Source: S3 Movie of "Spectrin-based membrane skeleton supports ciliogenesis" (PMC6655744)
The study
The authors use genome editing to put human disease-associated mutations into the spectrin genes of the nematode Caenorhabditis elegans. Spectrin is a protein of the skeleton beneath the plasma membrane. They test what the mutations do to cell shape, development and sensory neurons.

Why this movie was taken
It is the control, without the disease mutation, for a matching movie of an embryo whose beta-spectrin carries a small in-frame deletion linked to spinocerebellar ataxia type 5. The embryo is a knock-in in which the worm's own beta-spectrin, UNC-70, carries GFP at its N terminus. Single panel, spinning disk confocal fluorescence, contrast inverted: darker means more GFP::UNC-70. One frame every 2 min; the printed clock runs from 0 min (comma stage) to 60 min. A scale bar is drawn without a printed value; the related figure gives 5 µm, probably the same here.

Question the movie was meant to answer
Where is GFP::UNC-70 in the embryo, and how do its distribution and the shape of the embryo change, if at all, over this hour of development?

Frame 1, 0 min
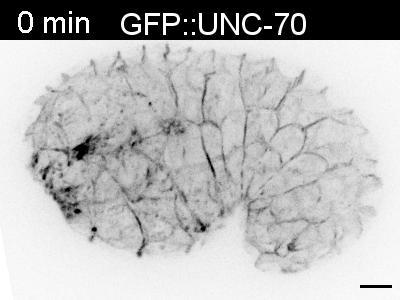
This comma-stage *C. elegans* embryo is at the start of elongation, when the epidermis squeezes a bean-shaped body into a long, thin worm. In other work, actomyosin in the lateral seam cells drives the early squeeze, while the dorsal and ventral epidermis, with its circumferential actin bundles, plays a more passive part (PMC6027879). Alpha-spectrin pairs with either of two beta-spectrins: UNC-70, found at many cell contacts in the embryo and important in neurons and muscle, or the apical heavy chain SMA-1, the one more closely tied to epithelial shaping (PMC10308243). UNC-70 therefore probably reports the skeleton of lateral and basal membranes here. This control asks where normal beta-spectrin sits while the body deforms, to set a baseline for the ataxia deletion.

The embryo is folded at its ventral cleft, with the bulky head on one side and the tail, still short, curling under on the other. GFP::UNC-70 lines epidermal cell borders, outlining rounded lateral cells, probably seam cells, flanked by taller dorsal and ventral neighbours. Dorsal borders seen nearly edge-on make short spikes along the back. Fainter label lies between borders, as expected for a cortical mesh, though out-of-focus cells could add to it. Some borders are much darker than others, perhaps because membranes overlap or stand upright in the focal plane. The head carries the densest patches and puncta, and a ring of puncta sits on its flank where head meets trunk. These could be developing neurons or their processes, but without a second marker I cannot assign them.

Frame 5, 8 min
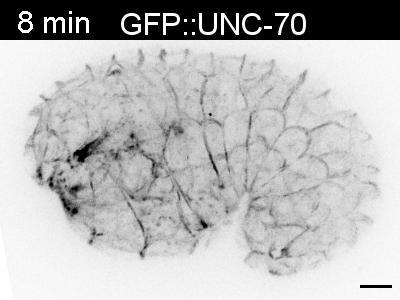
The epidermis is deforming slowly and as a connected sheet: over 8 min, the trunk and tail cells keep nearly the same neighbours and outlines, while the tail tip moves slightly forward beneath the body and the ventral cleft narrows. That fits the slow onset of elongation, though the squeeze is still too small to measure here. UNC-70 stays on the same borders as they shift, so the spectrin skeleton appears to move with the membranes it supports. Turnover within it cannot be seen.

The head changes more. Its largest UNC-70 patch draws into a compact streak, dense toward the nose and tapering backward, and a shallow notch appears at the nose. Behind it, scattered label gives way to clearer, rounded cell outlines. Head cells are probably rearranging, and the streak could be a bundle of sensory dendrites, which in other work are drawn forward with the anterior epidermis. Gathered membranes or a focal shift could look similar.

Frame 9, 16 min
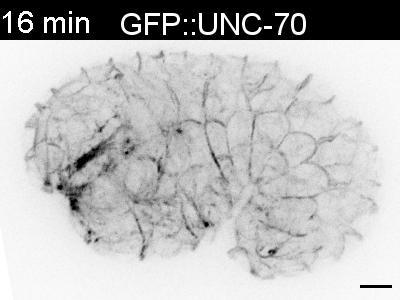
The embryo is now visibly elongating, and the sheet still holds together: the tail pushes forward under the trunk by roughly half a scale bar (about 2.5 µm if the bar is 5 µm), narrowing the cleft, while the rounded lateral cells keep their neighbours and UNC-70 stays on their borders. That suggests the tissue lengthens mainly through small changes in cell shape rather than cell exchange.

In the head, the UNC-70 streak becomes straighter, more even and about a fifth longer, close to two scale bars, and its front end moves toward the notch at the nose without yet joining it. Puncta scattered behind the nose gather into a few dense clusters at the notch, where the streak points, and a thinner parallel strand is evident dorsally by 16 min. This strengthens the dendrite-bundle reading: in other work, amphid dendrite tips ride forward with the epidermis to the sensory depression while their cell bodies stay nearly still, so the dendrites lengthen from the front (PMC6400498). The dorsal strand could be another process or a membrane entering focus. Meanwhile the ring of puncta on the flank behind the head is fading, so not all early UNC-70 clusters are maintained. Without a neuronal marker the identities remain probable.

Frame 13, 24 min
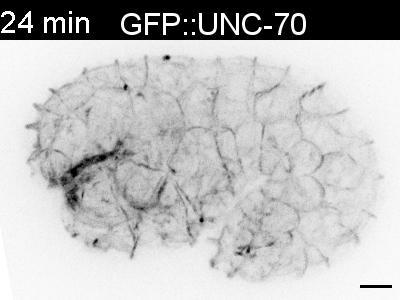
Elongation gains pace sharply after 20 min: a UNC-70-rich spot at the tail tip advances by a little over one scale bar across the interval, about one bar of it between 20 and 24 min, and structures inside the tail by about three-quarters of a bar. The dorsal epidermal borders show how the sheet accommodates this. Those over the head hardly move, while those farther back shift tailward by increasing amounts, up to about half a bar, so the body is stretching along its axis, although some sliding around the rear bend may add to it. Most trunk cells keep their neighbours and UNC-70 stays on their borders, as expected if the spectrin skeleton deforms with the membrane.

In the head, the streak becomes a longer, gently curved and more continuous bundle whose front now merges with the dense clusters at the nose, which fits dendrite tips arriving at the sensory depression. The thinner dorsal strand breaks up and fades, so it was probably a membrane passing through focus, though it may have joined the bundle. Beneath the bundle's rear half, a rounded cup of UNC-70 darkens from 20 min, with straighter borders meeting at its rear upper corner. It could outline rounded cells or be a forming process tract, and a change of focus could sharpen it. The ring of puncta behind the head has largely faded.

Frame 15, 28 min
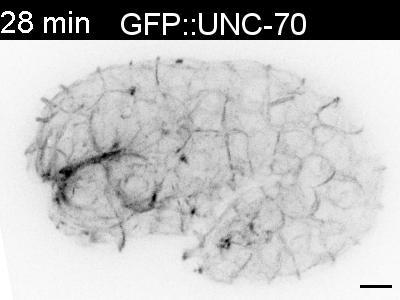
The embryo is elongating while its whole body slides around inside the eggshell. Dorsal borders, now including those over the head, shift tailward by about 0.4 scale bar, while ventral head borders move noseward. The tail tip advances nearly a full scale bar, mostly by 26 min. Since the head-to-tail gap closes by only about half a bar, rotation explains part of that advance. Spacing between dorsal borders barely changes, so I see no further stretch there; elongation is probably being accommodated around the rear bend and in the tail. Epidermal UNC-70 keeps to its borders.

The head bundle grows slimmer and straighter without clearly lengthening, and a fine curved strand trails from its rear end. That fits packing of processes, perhaps dendrites, though a changed focal plane could also slim it. Fine parallel strands also appear near the nose from 26 min, possibly neurites or narrow epidermal borders. The straight borders meeting behind the bundle fade or break up, so they may have simply passed through focus. The cup beneath the bundle persists and darkens slightly, its front side now running up to the bundle, while a thin arc rises dorsally from the same place by 28 min.

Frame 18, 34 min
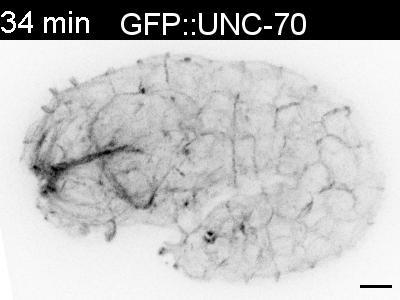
The embryo keeps elongating and sliding inside its eggshell, but both slow after 30 min. The tail tip advances about three-quarters of a scale bar, more than half of it in the first 2 min. Meanwhile dorsal and trunk borders shift tailward by about 0.3 bar and a ventral head border moves noseward, so rotation again explains part of the advance. Trunk border spacing barely changes, but one long border, previously broken and kinked, now runs almost straight. This could reflect tension, though coming into focus could also complete it.

In the head, the dense bundle thins and extends both toward the nose and along its trailing strand. Its full length hardly changes, so processes, probably dendrites, seem to be consolidating along an existing path. Beneath it, the rounded cup of UNC-70 sharpens into a V. The V's front arm reaches the bundle where the thin dorsal arc leaves it, so arm and arc look like one path crossing the bundle. That could be axons joining the forming nerve ring or simply stretched cell borders; this marker cannot distinguish them. Strands near the nose darken and persist, making a passing focal effect less likely.

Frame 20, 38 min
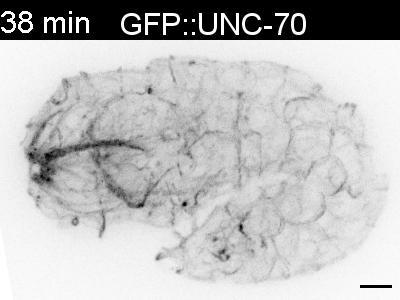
The embryo changes posture more than it lengthens. The tail tip advances about a quarter of a bar by 36 min, then slips back most of that way, so net elongation is small. Between 36 and 38 min the nose lifts dorsally by about 0.4 bar, dorsal head borders shift tailward, ventral ones noseward, and a step forms where the flattened head meets the trunk. At the same time a group of UNC-70 puncta inside the tail shifts by about three-quarters of a bar while the tail outline barely moves, so the tail is probably rolling about its axis. Abrupt movement at both ends suggests an early muscle twitch; in other work muscle activity starts at about 1.7- to 1.8-fold (PMC11189629), but 2-min sampling cannot show a contraction. Rounded outlines emerge around the rear bend, perhaps as the body rolls.

The head bundle bends without breaking: its rear end stays put as the nose lifts, and it becomes a smooth arch. UNC-70 clusters now flank a pale gap at the nose, possibly the future mouth. The V's front arm still continues past the bundle into the dorsal arc as the head tilts. That favours a developing nerve ring somewhat, though cell borders remain possible.

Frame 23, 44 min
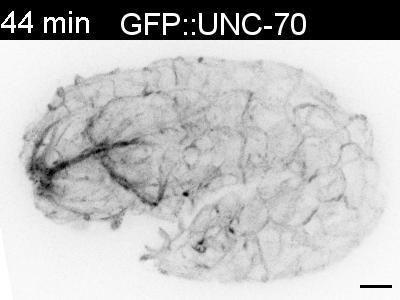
The embryo rocks its head both ways while the tail keeps extending, which makes early muscle twitching likelier. After a small dip by 40 min, the nose lifts again by about 0.3 bar by 42 min, then drops ventrally by about 0.7 bar by 44 min, with dorsal head borders moving noseward and ventral ones tailward. The puncta inside the tail return to their former place by 40 min, so the tail's roll was brief. At 40 min, head borders appear as comb-like repeats, as expected if the embryo moved while focal planes were being collected. The tail tip advances about half a bar, mostly from 40 to 42 min, and holds as the head swings back.

UNC-70 stays in the bundle, V and dorsal arc as they tilt together. The arc becomes more continuous and crosses the bundle into the V's front arm. In other work, amphid axons leave cell bodies behind the nerve ring, and most run through a ventral commissure before entering it (PMC6748829), so the rear arm could be that commissure and the front arm the ring. This favours neurites, still without a neuronal marker. The pale gap at the nose disappears, weakening my mouth reading.

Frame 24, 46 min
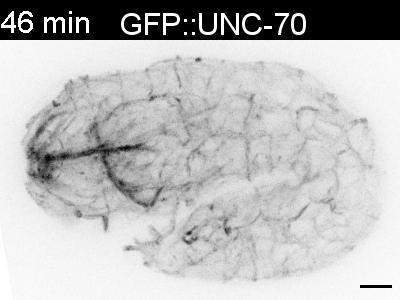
The embryo swings its head dorsally again, undoing about half of the last ventral drop, while the tail pushes farther under the trunk. The nose rises about 0.4 bar, dorsal head borders shift tailward and ventral ones noseward, yet mid-trunk borders stay almost still, so the head is bending or turning rather than the whole embryo sliding. The tail tip advances about half a bar, and its base much less, which suggests local extension or flexing. Comb-like repeats at the tail tip indicate movement during image collection. Repeated reversals fit muscle twitching, though 2-min sampling still cannot show a contraction.

UNC-70 stays in the head bundle as it pivots near its crossing with the V's front arm and straightens, so its earlier arch was probably partly postural. The front arm is smoother, and fine strands fan tailward from it; these could be axons joining a nerve ring, or cell borders. The bundle's rear end still frays, as expected if dendrites separate toward their cell bodies.

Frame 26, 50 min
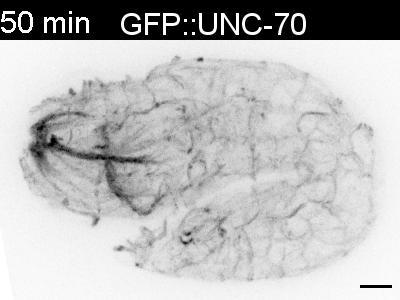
The embryo swings its head both ways within 4 min, while the tail extends only early. By 48 min the nose dips ventrally by about a third of a bar and the tail tip advances by a similar amount; by 50 min the nose lifts almost a full bar, while the tail tip holds. Dorsal head borders shift tailward, ventral ones noseward, and a step reappears where the flattened head meets the trunk. Mid-trunk borders barely move, so the head is bending or rolling locally. Repeated reversals again suggest muscle twitching, still unresolved at this sampling.

The UNC-70-rich bundle remains unbroken but sags into a curve as the nose rises, as it did at 38 min, supporting a postural cause. Its connection to the V persists, whereas the dorsal arc becomes patchier, probably through a focal shift. Dorsal and ventral strands now converge at the nose around the main bundle, resembling sets of sensory dendrites sharing anterior anchors, though epidermal borders could contribute. Spectrin would help such processes survive bending, but this control does not test that.

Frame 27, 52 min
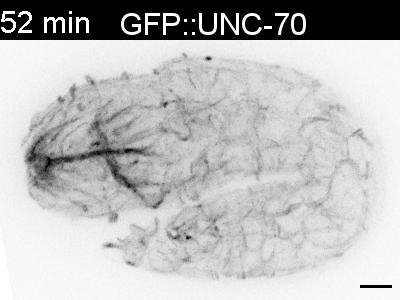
The embryo swings its head back ventrally, undoing much of the last lift, while the tail resumes its advance. The nose drops by about 0.6 bar, dorsal head borders move noseward and ventral ones tailward by up to half a bar, and the step between head and trunk smooths out. The tail tip gains about a third of a bar, but trunk borders slip tailward by 0.15 to 0.3 bar, so sliding around the bend probably explains part of that gain. Comb-like repeats on a ventral head border show movement during image collection, again consistent with twitching.

As the head drops, the UNC-70-rich bundle pivots near its crossing with the V and loses its sag, so it bends and recovers without breaking. The dorsal arc again runs continuously through the crossing into the front arm, so its patchiness at 50 min was probably focal. Strands fanning tailward from the arc are clearer, and the bundle's rear end splits. Both fit processes leading to cell bodies around a nerve ring, although cell borders could contribute.

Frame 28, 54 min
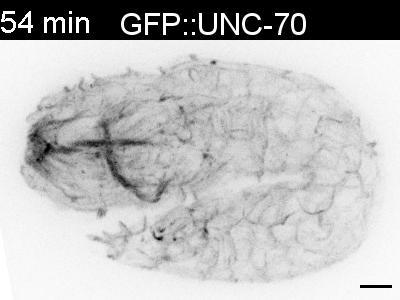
The embryo lifts its head dorsally again, reversing the previous dip, while its body slides around the rear bend. The front of the UNC-70-rich bundle rises by nearly half a bar. Dorsal head borders shift tailward and ventral ones noseward by up to a third of a bar. The tail tip gains about half a bar, but dorsal trunk and rear-bend borders also slip along the body's curve, so elongation probably accounts for only part of this. Another quick reversal again fits muscle twitching.

The bundle now looks like two overlapping, slightly offset segments. Head movement between focal planes, or separate fascicles within the bundle, could cause this; a break is unlikely given how it recovered from earlier bends. The V rounds into a smooth U, its rear arm clearer, while strands spread dorsally and ventrally from a dense, wedge-shaped nose. This still fits nerve ring, commissure and dendrites with shared anterior anchors, although the rounding could reflect head roll and cell borders may contribute.

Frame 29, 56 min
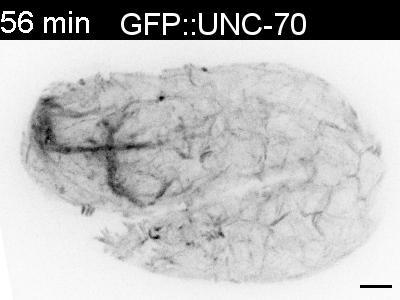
The embryo twists its head further dorsally while the tail eases back, so this interval is mostly movement, with no net elongation to see. The top of the nose rises by roughly two-thirds of a bar, dorsal head borders shift tailward and a ventral one moves noseward by about 0.4 bar. Dorsal trunk borders instead shift slightly noseward, and the tail tip retreats by about a quarter of a bar. Comb-like repeats on the ventral head border and in the tail show movement during image collection, again fitting muscle twitching.

The UNC-70-rich bundle barely rises and rejoins into one straight line, so the offset segments at 54 min were probably caused by head motion, not a break or separate fascicles. The dense nose wedge spreads into a broad band, probably as the head rolls or presses against the eggshell. The U becomes angular again, so its rounding was probably postural. Above the crossing, the dorsal arc now forks, with a longer strand running tailward, possibly axons leaving the nerve ring, although cell borders remain possible.

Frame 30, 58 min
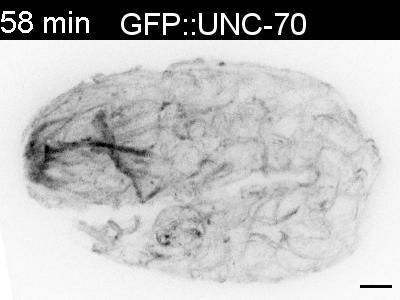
The embryo swings its head back ventrally and pushes its tail forward, in one of its larger posture changes so far. The dense nose region drops by roughly a full bar, undoing the last lift, and the tail tip regains its lost ground, moving forward by about half a bar and up toward the head. A dorsal trunk border slips tailward by about half a bar while lateral mid-trunk borders hardly move, and UNC-70 puncta at the tail's base shift away from the tip by about a third of a bar. So the body is probably rolling and flexing, and little of the tail's gain need be new length. Fine comb-like banding at the bundle's rear end again shows movement during image collection, consistent with muscle twitching.

The UNC-70-rich bundle barely shifts at its crossing but arches gently dorsally, opposite to its sag when the nose rises, which supports a flexible bundle following head posture. The U sharpens into a straight-armed V, as expected if its shape depends on head roll. The dorsal fork gives way to a fan of fainter strands, so I would not read it as a fixed axon branch point. Strands converge on the nose from both sides of the bundle, still fitting dendrites with anterior anchors, although epidermal borders may contribute.

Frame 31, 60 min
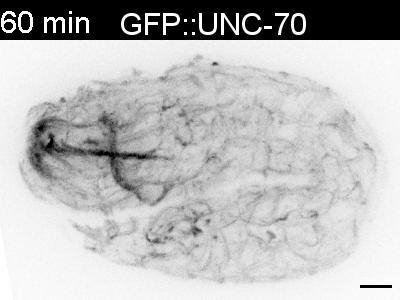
The embryo lifts its head dorsally once more, while the tail tip advances only about a fifth of a bar. The nose rises by nearly 0.4 bar as the bundle's crossing drops by about a quarter of a bar, and the head flattens dorsally, so the head is tilting or rolling. Puncta at the tail's base swing forward again by about half a bar, more than the tip does, so the tail is flexing or rolling too. Comb-like banding along the bundle again fits twitching.

The UNC-70-rich bundle trades its dorsal arch for a slight sag without breaking, and the V rounds into a U, supporting postural control of both shapes. A dorsal strand again runs from the nose almost to the arc, and a fine strand trails behind the bundle, probably dendrites, though cell borders remain possible.

Over the hour, this control embryo lengthened and began moving. UNC-70 stayed on cell borders throughout but became most prominent in nose, bundle and ring-like head structures, consistent with spectrin enriched in developing neurites. Those identities, and spectrin's mechanical role, are not tested here; the mutant comparison can address the latter.

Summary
Elongation reshapes the embryo as its epidermis squeezes the body into a longer, thinner form, while spectrin lines the membranes that must deform. At 0 min, comma stage, GFP::UNC-70 mainly outlines epidermal cells, with patches in the head. From 8 to 24 min, trunk cells largely keep their neighbours as the tail advances, slowly at first and much faster after 20 min, suggesting shape change more than cell exchange. The tail's front edge ends nearly six scale bars forward (roughly 28 µm if the bar is 5 µm), beneath the head as the embryo approaches two-fold, although sliding inside the eggshell, rolling and flexing contribute.

In the head, the largest patch becomes a streak by 8 min, joins the nose clusters at 20 to 22 min and is a slim bundle by 28 min. A cup of UNC-70 beneath it darkens from 20 min and becomes a V by 34 min, continuing past the bundle into a dorsal arc. Together they resemble amphid dendrites, nerve ring and commissure. From 38 min the head repeatedly swings up and down and the tail rolls, probably through early muscle twitching, and the bundle bends and recovers. Trunk borders fade by about a third, mostly by 32 min, and change little afterward.

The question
The movie answers this partly. It clearly shows UNC-70 on epidermal borders at 0 min, with fainter label between them, then increasingly prominent in the nose, head bundle and ring-like structures at 28, 44 and 60 min. Shape change is also clear: the comma-stage embryo becomes a folded, nearly two-fold embryo. Cell identities are not established, because there is no neuronal or epidermal marker. A similar cup and ring-like band in the study's alpha-spectrin control make them less likely to be a quirk of this embryo or tag. Rotation and twitching prevent an exact elongation rate, while focus and possible bleaching limit intensity comparisons. As a control, it cannot show what spectrin or the deletion does; that requires the matching mutant movie and more embryos.

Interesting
First, trunk borders and head follow different courses. Border contrast falls from 0 to 32 min and then nearly levels off, while average head signal dips slightly by 24 min and then rises by about a fifth to 60 min. Bleaching alone would not brighten the head, so neurons may accumulate spectrin as epidermal cortex is diluted or thinned. Confidence is moderate for the pattern, low for the cause. Neuronal and epidermal markers, bleaching controls and tissue-specific GFP tagging of UNC-70 could test it.

Second, UNC-70 clusters differ in fate. A ring of puncta behind the head fades by 24 min, whereas a compact group in the tail persists at 28, 44, 54 and 60 min and travels with it. The tail group could mark tail neurons, such as phasmids, or junction-rich rectal cells. Confidence is high for fading and persistence, low on identity. Phasmid and junction markers would distinguish these.

Third, the bundle sags or arches with head posture yet stays continuous (54 and 60 min), so it may be a flexible, anchored dendrite bundle. Confidence is moderate. Faster imaging with a dendrite marker, in paralysed embryos and in the deletion strain, could show whether muscle drives the bending and spectrin protects the processes.

